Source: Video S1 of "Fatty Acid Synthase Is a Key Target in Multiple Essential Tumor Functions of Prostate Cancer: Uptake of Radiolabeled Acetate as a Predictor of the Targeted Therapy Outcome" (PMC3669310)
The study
The authors use lentiviral short-hairpin RNA to lower FASN, an enzyme that makes fatty acids, in the human prostate cancer line LNCaP, and compare these cells with control cells in culture.

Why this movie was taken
It is the control of a pair of time-lapse films; the other film shows FASN knockdown cells. The cells here are LNCaP carrying a non-targeting shRNA (control-RNAi), selected with puromycin, so FASN is not targeted. Single panel, transmitted light on a motorized inverted microscope with a stage-top incubator, 10× magnification; grey levels only, no fluorescent marker. The methods give one image every 2 h for 5 days; the file holds more distinct frames than that would produce, so the exact interval is unsure. The printed clock (lower left) runs from about 11 s to 5 days. Scale bar 200 µm.

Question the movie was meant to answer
How do the shape, position and number of control cells on the culture plate behave over five days, as a reference for the knockdown cells?

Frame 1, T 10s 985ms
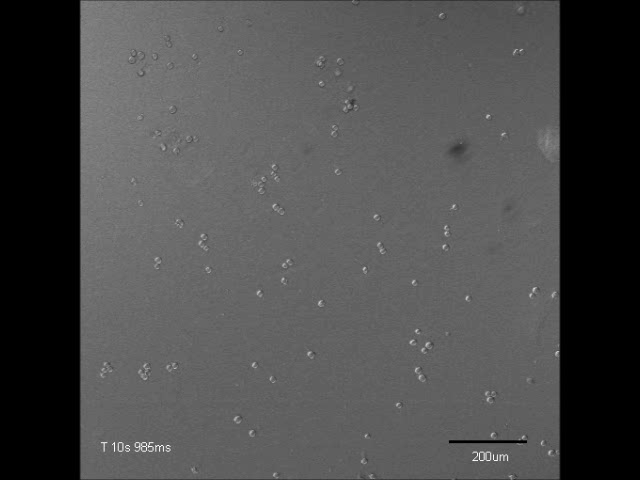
These are LNCaP cells, an androgen-responsive line derived from a lymph-node metastasis of human prostate cancer. From other work, they attach weakly to plastic, spread into spindly, epithelial-like shapes, divide slowly (roughly every one and a half to two and a half days) and tend to grow in clumps. They usually express abundant FASN, which builds palmitate from acetyl-CoA and malonyl-CoA, supplying membrane phospholipids, lipid stores and fatty acids for protein palmitoylation. The non-targeting shRNA should leave that supply intact, so this film asks how cells that still have FASN attach, spread, move and multiply, as the baseline for the knockdown.

At the start the cells have not spread: nearly all are compact spheres about 15–20 µm across, with refractile edges and no clear lamellae or protrusions. This is the shape expected of recently detached and replated cells, whose cortical tension rounds them up until integrin adhesions form and actin pushes the edge outward; plating time is not given, so that is an inference. Roughly a hundred cells lie sparsely over the dish as singles, pairs and small clusters. The groups probably reflect incomplete dissociation or settling together, since one frame cannot separate these from recent division. Most of the surface is free for spreading and growth.

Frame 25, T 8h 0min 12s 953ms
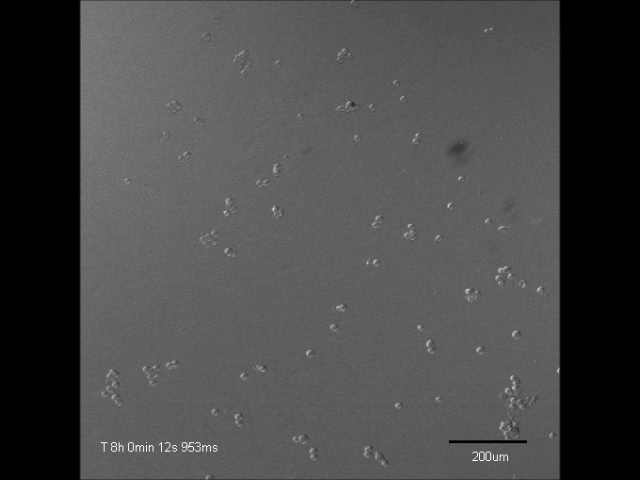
The LNCaP cells are still at the earliest stage of adhesion, and at 8 h they make contact with one another more readily than they spread on the plate. Most remain spheres. Only a few have lengthened, such as the cell beside the dark particle and a thin, spindly one toward the right edge, so integrin-based spreading has probably begun in a minority.

Many cells shifted in the first hour, then several singles barely moved, as if loosely anchored. Meanwhile neighbours drew together: scattered cells in the upper part of the field became a tight cluster. Cadherin adhesion, which LNCaP cells are known to have, could hold them together, though drift of weakly attached cells may have brought them into contact.

The large lower-right clumps are arrivals, not offspring. One group comes in at 3 h still out of focus, so above the plate, drifts about 100 µm before settling by 5 h, and an even larger clump is suddenly there at 5 h; both then compact. Cells and groups were therefore still sinking from the medium hours into the film. This supports the earlier idea of incomplete dissociation or settling together, and makes cell counts here a poor measure of proliferation.

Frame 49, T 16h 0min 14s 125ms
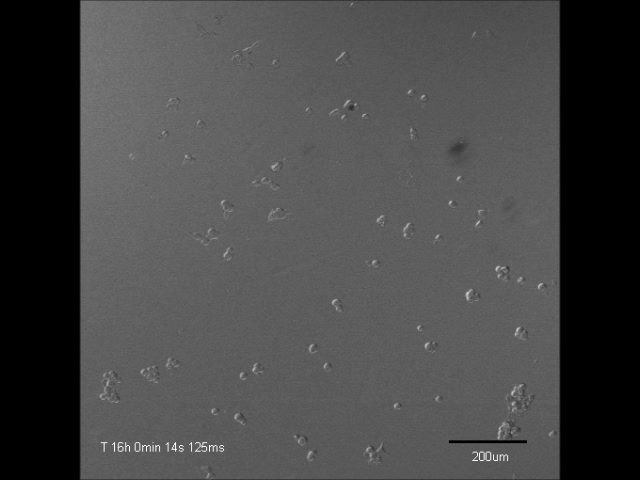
The control cells now take two routes. In the upper and left-centre part of the field, adhesion to the plate is winning: from about 13 h, cells in several small groups flatten and push out pointed processes. The uppermost cluster sends out a long extension, and a tight central group becomes a flat, angular island. Actin-driven protrusion stabilised by integrin contacts is the probable cause.

Elsewhere, mostly toward the lower right, cell-cell adhesion still dominates. Loose groups pull into rounded aggregates with less distinct cell borders, consistent with cadherin contacts and cortical tension, though no marker shows these. One single sphere covered roughly 90 µm within an hour to join a neighbour, so rolling or drift is likelier than crawling. Another briefly became crescent-shaped around 13–14 h, then rounded up again, so early spreading can be reversible.

Why the regions differ is unclear; local surface properties or clump size could contribute. I see no clear division, and merging still confounds counts.

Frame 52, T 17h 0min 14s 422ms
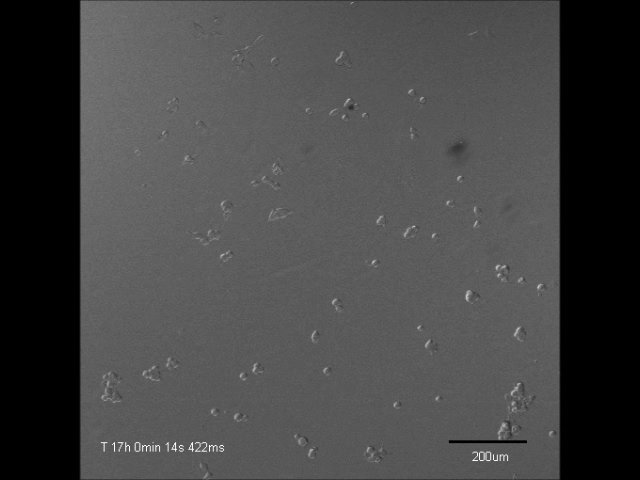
The control cells are now testing the plate individually, and spreading is no longer confined to the upper and left-centre groups. Toward the lower right, a rounded pair becomes angular with pointed edges, while a single sphere below the centre turns lens-shaped and shifts about 30 µm in the hour. That pace could be early crawling, but rolling before it gripped is also possible. This weakens the regional split I described earlier; timing of adhesion may matter more than place.

The flat central island thins further, its edges pulled taut between pointed corners, as expected where actomyosin tension acts between anchored sites. Adhesion still fails elsewhere: a tailed cell right of centre retracts its process and rounds up, and the bottom cluster draws in its long extension.

Small aggregates also remodel. One reorients and lengthens, another becomes smoother and more compact, probably through cadherin contacts and cortical tension. I cannot identify a division with confidence.

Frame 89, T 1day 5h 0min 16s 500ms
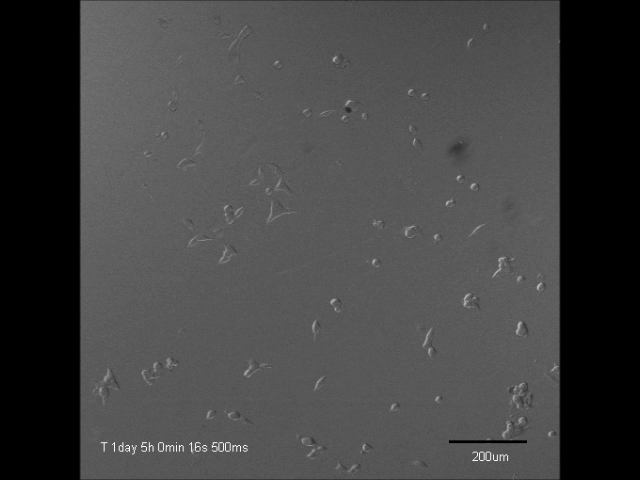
Adhesion to the plate is now gaining over cell-cell cohesion: between 17 and 29 h many control cells change from spheres to anchored spindles or triangles, probably as integrin contacts mature and support actin protrusion. The central island draws into a three-pointed form with concave edges, as expected for contractile tension between fixed corners. The lens-shaped cell below the centre lengthens almost in place, so it has gripped, while a nearby sphere stays round until about 27 h and becomes a spindle within two hours.

Several aggregates open up. The bottom cluster separates into spread cells, and a triangular cell now lies apart from the uppermost group, so many cell contacts are reversible. Crawling probably contributes: right of centre, an elongated cell covers roughly 80 µm in four hours to reach a sphere, and has rounded up by the time it gets there at 21 h.

Spreading remains uneven: several singles stay spherical and the large lower-right clumps stay compact. One small sphere toward the lower right, which never spread, breaks into two tiny bodies at 26 h and leaves only a faint trace from 27 h. Death of a cell that failed to attach fits, and detachment of what was left could explain the loss. I see no unmistakable division, so the spread shapes show attachment, not yet proliferation.

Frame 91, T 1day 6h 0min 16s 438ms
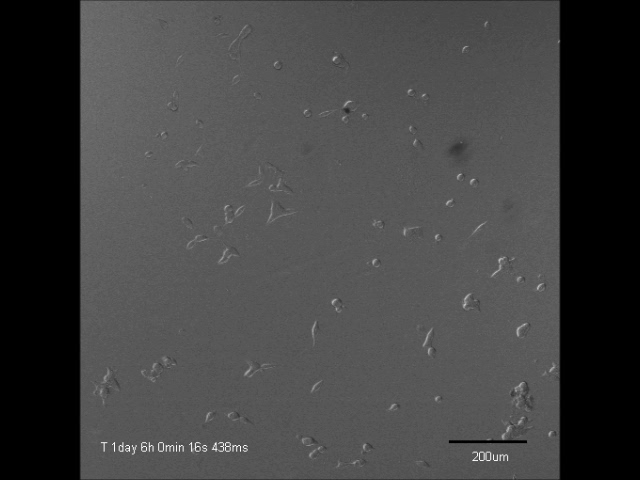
Spreading and retraction run side by side in the control cells within this single hour, so adhesion at 30 h is a dynamic balance. Right of centre, a rounded cell or small group flattens into a broad, angular sheet about 50 µm wide, probably as actin protrusion is captured by new integrin contacts. The lens-shaped cell below the centre draws out into a thinner spindle, and a nearly round cell toward the lower right becomes pointed.

Other cells lose ground. A spindle near the upper right rounds up and shifts about 20 µm, and the triangular cell below the uppermost group shrinks to a small lens, as expected when anchors release and cortical tension pulls the cell in. Rounding before mitosis is possible for the former, but no daughters appear.

Cohesion persists too: the smooth aggregate near the right edge turns and reshapes without opening, while the lowest clump puts out pointed processes. I see no clear division.

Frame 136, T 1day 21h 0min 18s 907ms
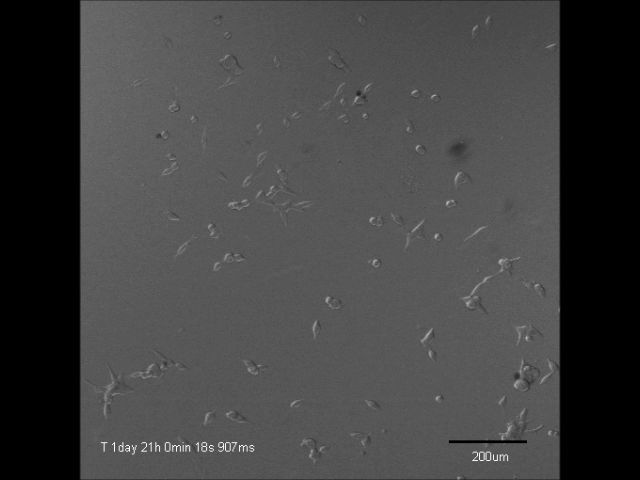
Between 30 and 45 h the control cells spread further, and the first well-resolved divisions appear. At upper left an isolated sphere, with no neighbour close enough to join it, is replaced at 36 h by two touching spheres of about half its size. By 42 h they have flattened and parted, and by 44 h they lie about 100 µm apart: cytokinesis, re-attachment and crawling fit this sequence. Left of the large dark smudge, a lens-shaped cell rounds at 41 h and is two small spheres at 42 h, a second probable division.

Anchored shapes often persist. The angular sheet right of centre becomes a concave-edged triangle by 32 h and keeps its corners for 13 h, as expected when mature integrin adhesions resist actomyosin pull. Two cells near the upper right are spindles by 35 h and stay spread. Yet the three-pointed central island lets go by 34 h and opens into several cells, and the dark-marked clump at lower right shrinks by about 40% within the hour to 36 h, then spreads again by 40 h, as if it let go and re-gripped together.

The smooth aggregate near the right edge opens on several corners by 42–45 h, and the lowest and lower-left clumps send out radiating processes. A bridge between two right-hand clusters forms by 40 h, draws back at 42 h and re-forms. A rounded doublet right of centre could be a division, but pairing is equally possible.

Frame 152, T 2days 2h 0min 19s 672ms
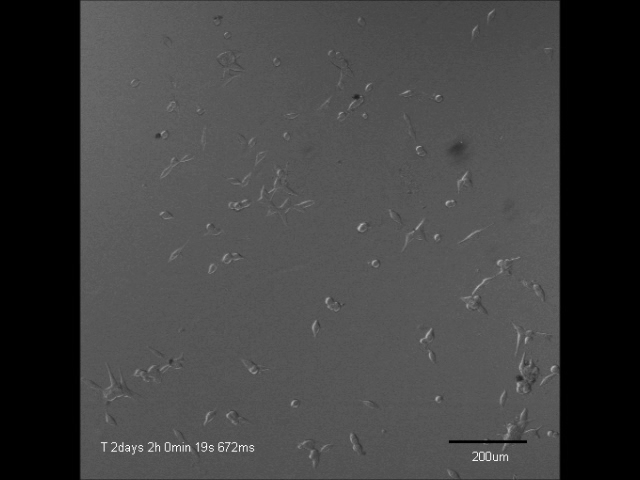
Between 45 and 50 h the control cells stay largely spread but keep rearranging their contacts, so cohesion is being renegotiated rather than lost. The aggregate near the right edge opens further: one cell stretches into a long, anchored spindle while its neighbour extends a thin process the other way, as actin protrusion and integrin grip would produce. A spindle cell separates from the lower-left cluster, whereas another, near the dark particle, reaches up and joins the group above it.

The bridge between the right-hand clusters lets go around 48 h, shortens with a blunt tip, then reaches out again by 50 h. Its swollen middle suggests a whole elongated cell rather than a bare process.

Spreading remains reversible, since an upper-left spindle rounds up while a tailed cell to the upper right lengthens toward a sphere. The possible dividing doublet right of centre compacts into one rounded outline and shifts about 35 µm, favouring pairing over division. I see no clear mitosis.

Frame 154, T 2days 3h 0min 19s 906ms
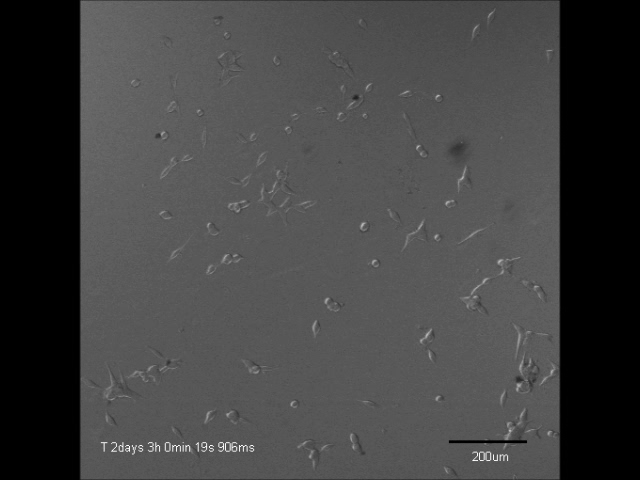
The control cells keep trading rounded for spread shapes within this hour, and one offers a new division candidate. The large sphere at the tip of the tailed spindle, upper right, which had been swelling and lengthening, becomes a two-lobed doublet almost in place, with no obvious free cell arriving. Cytokinesis of a mitotically rounded cell would explain this, but two overlapping cells sliding apart could look the same. If these are daughters, they should separate and flatten over the next hours.

Spreading gains at several contacts. At the right edge, a sphere resting on a spindle flattens into an angular shape, and rounded cells in the upper-middle group sink into a flat, pointed island. A small lens-shaped cell now lies apart below that island, so its former long extension probably included a cell that let go.

Retraction continues as well: a tailed cell at left centre rounds up, and spindles near the upper-middle group shorten. The bridge between the right-hand clusters holds, so its renewed contact has lasted the hour.

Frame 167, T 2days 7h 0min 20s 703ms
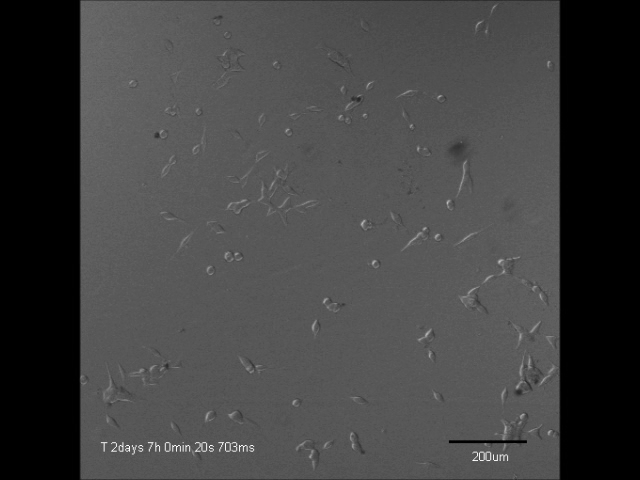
The control cells keep dividing and swapping anchors over these four hours. At the top right, one of two neighbouring spindles rounds up at 52 h, is a doublet of two half-size spheres at 53 h, and is two tapered cells by 54 h that draw apart to about 60 µm by 55 h. Its neighbour stays in view as a spindle throughout, so cytokinesis followed by quick re-spreading is by far the best reading.

At the right edge, the long spindle loses its downward arm within about an hour and then re-spreads as a star with several points, as expected when adhesions release under actomyosin tension and protrusion resumes elsewhere. The triangle right of centre, which had held its corners for many hours, collapses by 52 h and is a one-sided spindle by 53 h, so even mature-looking anchoring is reversible.

Other cells gain hold: a lower-right sphere becomes a spindle by about 54 h, and the cell below the large dark smudge extends down to a neighbouring sphere. A cell leaves a left-hand chain and shifts about 30 µm to touch a spindle. Meanwhile, the pair left of centre rounds up.

The possible dividing doublet loses its tailed neighbour and flattens, but its lobes do not yet separate. Near the upper dark particle, one rounded cell is now two smaller spheres, another candidate, though an overlapped pair could look the same.

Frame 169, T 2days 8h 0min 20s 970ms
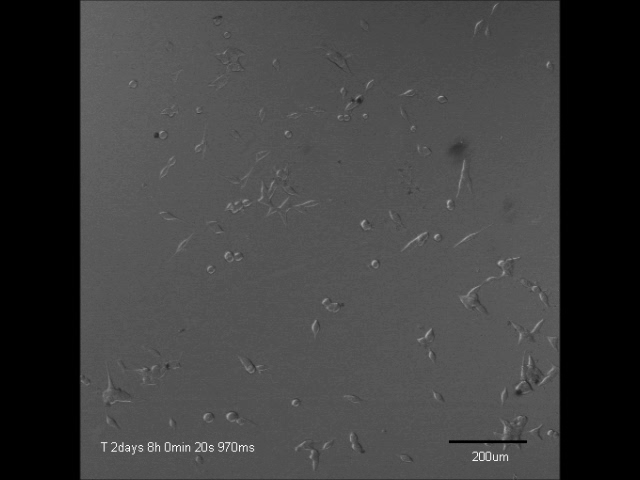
Over this hour several spread control cells let go and round up while others gain grip. Near the bottom left, two neighbouring pointed cells become large, smooth spheres almost in place, one still beside a tapered tail or small neighbour. Loss of adhesion under cortical tension would do this. Pre-mitotic rounding is also possible, but no daughters are visible yet.

The flat group beside the central island partly balls up into distinct lobes, and the spindle at upper right withdraws the long thread that reached a sphere. The tailed cell right of centre draws in its process too. A thin spindle at the bottom edge probably became the shorter lens about 50 µm away.

Adhesion gains elsewhere: an upper sphere turns lens-shaped, and a spindle in the lower-left cluster now links to its neighbours by a thin process.

The earlier doublet at upper right is still two bodies side by side, a small pointed one and a broader, flatter one, so both lobes are now spreading. That keeps division likely, with an overlapped pair as the alternative. The two spheres near the upper dark particle stay touching, so their origin remains open.

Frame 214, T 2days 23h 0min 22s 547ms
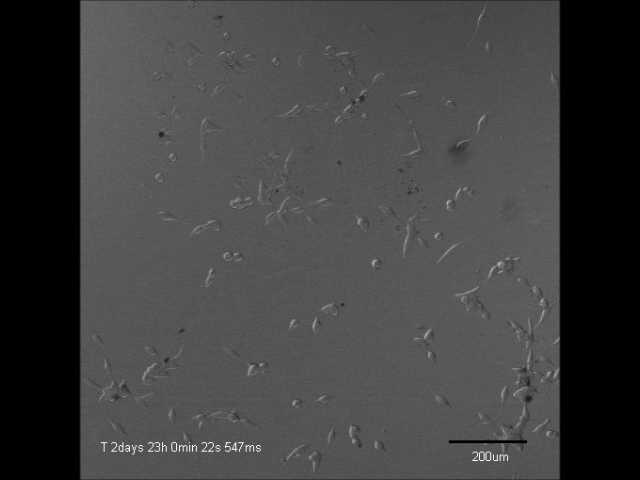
Between 56 and 71 h the control cells join into multicellular strings, especially near the right edge. A short chain there lengthens downward and meets the star-shaped group by about 66 h. That group also contacts the dark-marked clump, which an upward process from the bottom clump reaches. Crawling and cadherin contacts probably build these links; growth may add cells. The bridge between the right-hand clusters breaks near 66 h and re-forms by 68 h, so linkage remains reversible.

Cells disperse elsewhere: a group below the centre stretches and releases one cell, while a linked pair at the left separates into two spheres by 66 h.

Proliferation gains support. An isolated sphere left of centre becomes a doublet almost in place by 63 h, and the pair then lengthens without separating; division fits best, although a hidden neighbour is possible. The two large bottom-left spheres re-spread by 58 h and later form a string of perhaps three or four cells. Brief mitotic rounding would explain this, but so would temporary detachment.

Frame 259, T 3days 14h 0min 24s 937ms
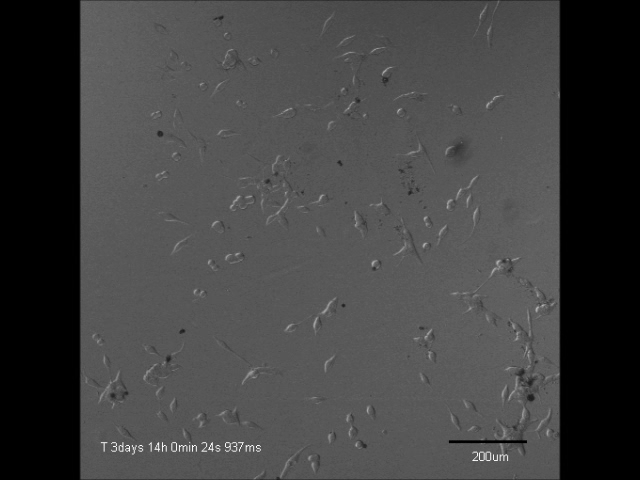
The control cells are proliferating: two divisions in this interval can be followed from spindle to daughters. A lone spindle left of the dark-marked clump at lower right rounds at 75 h and becomes a doublet by 76 h. By 78 h two tapered cells have replaced it, and they move apart to about 120 µm by 86 h. Its only near neighbour can be followed separately, so cytokinesis followed by re-spreading and crawling fits far better than a chance meeting. Here division adds a cell without building a clump. At upper right an isolated spindle rounds into one sphere at 83 h, is two spheres at 84 h, and by 86 h its daughters are spreading end to end but stay joined. So daughters may either disperse or keep contact.

The earlier doublet left of centre also separates, trailing a thin link. This strengthens the division reading, and its lower member later appears two-lobed. Several left-hand singles have become doublets too, probably by dividing, though pairing remains possible; one lone sphere there does so within a single hour, by 78 h.

Contacts keep turning over. The right-edge chain draws back from the star-shaped group by 76 h and compacts, while the bridge between the right-hand clusters thins but holds, consistent with stretched cell-cell adhesion. At upper left, a loose group packs into one lobed mass.

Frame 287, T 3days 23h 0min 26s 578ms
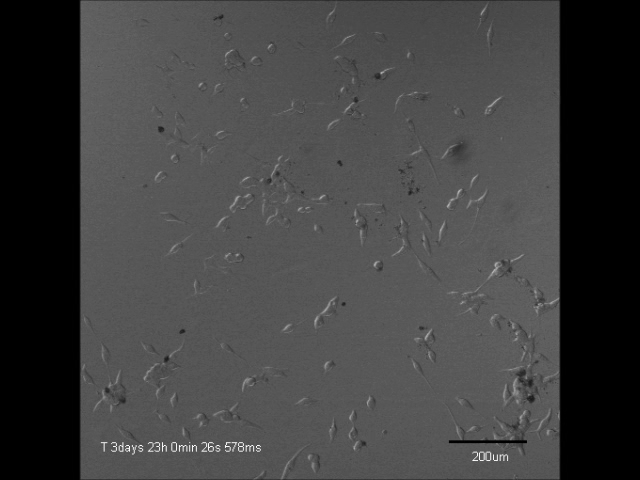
The control cells are dispersing into separate spindles, so motility now spaces out much of the population between clumps. The two daughters seen at lower right keep moving apart: their bodies lie roughly 200 µm apart by 95 h, each trailing a thin process toward the other. That fits crawling with slow rear release. Right of centre, one arm of the large branched group narrows and by 92 h is a nearly separate spindle, so that arm was probably a whole cell. Beside it, a sphere and a rounded doublet flatten from about 89 h into two spindles, as integrin-supported spreading would produce.

On the left, some rounded doublets spread into pointed shapes, as daughters could. The one that arose from a lone sphere within an hour at 78 h rounds into a compact oval; daughters pressed together would look like this, so it does not count against division. A lens-shaped cell by the central group becomes two touching spheres, a new division candidate.

Contacts still shift: the right-edge clump's tall upward process retracts near 92 h, while a cell beside the bridged cluster moves to the chain below and rounds up.

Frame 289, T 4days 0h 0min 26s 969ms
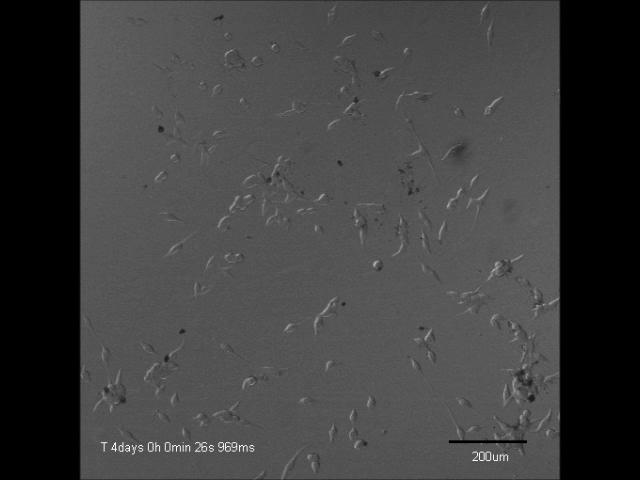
The control cells continue to disperse over this hour, and one candidate division gains support. The two touching spheres beside the central group flatten into lens shapes lying end to end, as daughters would when adhesion returns after mitotic rounding. They stay close together, so a resettling pair is not excluded. The left-hand cell that had become a compact oval is two-lobed again, as two daughters still in contact would be.

Right of centre, the branched group's former arm loses its thin link and is now a free spindle, completing the separation. This fits rear release of a crawling cell, with cell-cell contact giving way to grip on the plate.

Contacts also form: below the centre, a lens-shaped cell's process lengthens toward the neighbouring pair, and toward the lower left a spindle's process nearly reaches the next group. Meanwhile, a tailed cell at upper right rounds up, probably losing its anchors. The two lower-right daughters barely move, so their separation has slowed.

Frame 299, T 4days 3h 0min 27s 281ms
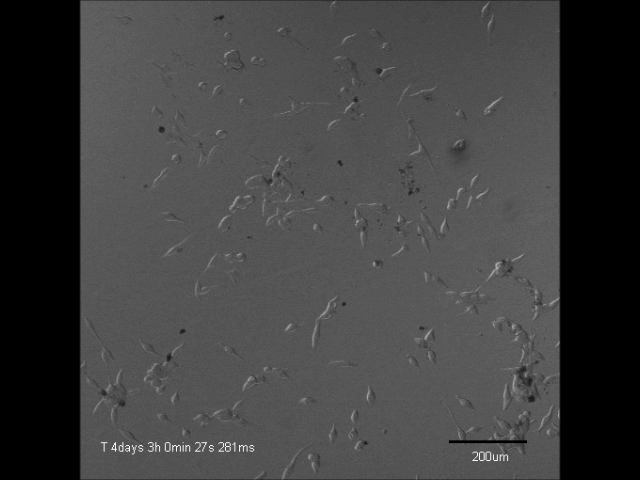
The control cells keep exchanging long, tethered shapes for separate, shorter ones, so rear release goes on while new adhesions form. At lower right, the upper daughter loses its long trailing process and becomes a short lens, while its sister keeps hers. The daughters' bodies stay nearly in place, which suggests tail retraction rather than renewed crawling. Below the centre, the process toward the neighbouring pair also withdraws by 98 h, so that contact fails. The pair's lower cell lengthens, and a nearby rounded cell flattens into a spindle, probably by integrin-supported protrusion.

Right of centre, the branched group's lower end comes free as a small spindle. A Y-shaped neighbour resolves into two spindles, and overlapping cells parting fits better than division because no rounding precedes it. The spindle beside the large dark smudge rounds up within about an hour.

Proliferation goes on. At the top left, a cell that had rounded into a large single sphere by 97 h is a doublet of smaller spheres at 98 h. Its only neighbouring sphere moves about 30 µm away in that hour and stays in view, so it did not join, and mitosis is the best reading. The end-to-end pair by the central group now forms one slender outline, so its origin stays open, and the left-hand doublet stretches out without parting.

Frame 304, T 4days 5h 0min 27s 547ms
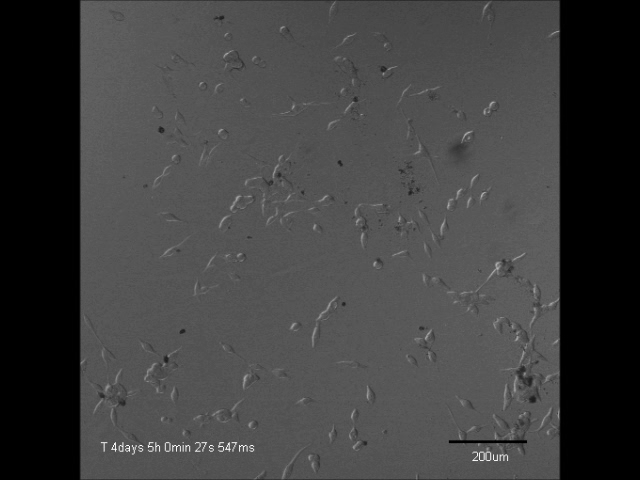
The control cells add a new division candidate while grip on the plate keeps turning over. At lower left, a small lone spindle rounds into a sphere within an hour and by 101 h is two small touching spheres, almost in place with no nearby cell seen joining. That order fits mitotic rounding followed by cytokinesis, though re-spreading of the pair is needed to confirm it; a dying cell breaking up could also leave small round bodies. At upper right, the two-sphere doublet seen between 100 and 101 h is not a new division: this body is the end-to-end pair left by the division at 84 h, and its two cells have simply rounded up together.

Cells also round elsewhere. The long-tailed cell at the top shortens its process, and the flat end cell of the chain toward the lower left becomes a bright, free sphere by 101 h, either detaching or rounding for mitosis. The cell beside the dark smudge lengthens again and shifts about 25 µm, so its earlier rounding was reversible. A small rounded cell merges into the group below centre-left as a neighbouring spindle's process reaches it, so contacts still form.

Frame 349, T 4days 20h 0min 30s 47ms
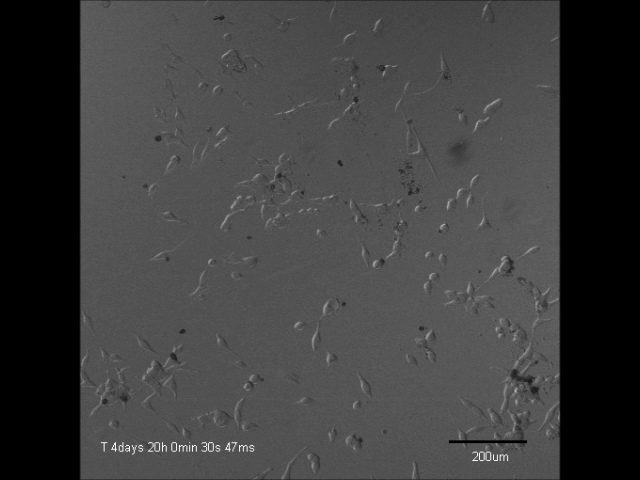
The control cells keep proliferating, with several divisions resolved. At lower right, the spindle that has lain beside the two earlier daughters since before their birth rounds by 105 h, is two small touching spheres at 106 h, and is two tapered cells end to end by 108 h. The upper daughter of the 76 h division stays a lens some 170 µm away throughout, so this is a separate lineage. Toward the lower left, the sphere released from the chain becomes two smaller spheres at 102 h and a tapered pair by 104 h, so its rounding was mitotic. The nearby small pair of 101 h has also re-spread as two spindles about 50 µm apart by 103 h, which confirms division rather than death. The joined upper-right pair flattens again into one broad outline.

Motility continues: the spindle at upper right moves about 60 µm, drawing out a long tail, as expected when the front advances before the rear releases. Cells right of centre link into a curved chain reaching a sphere, while below the centre a single cell joins the string by a thin process.

Between 113 and 116 h several spindles right of centre round up, from detachment or approaching mitosis.

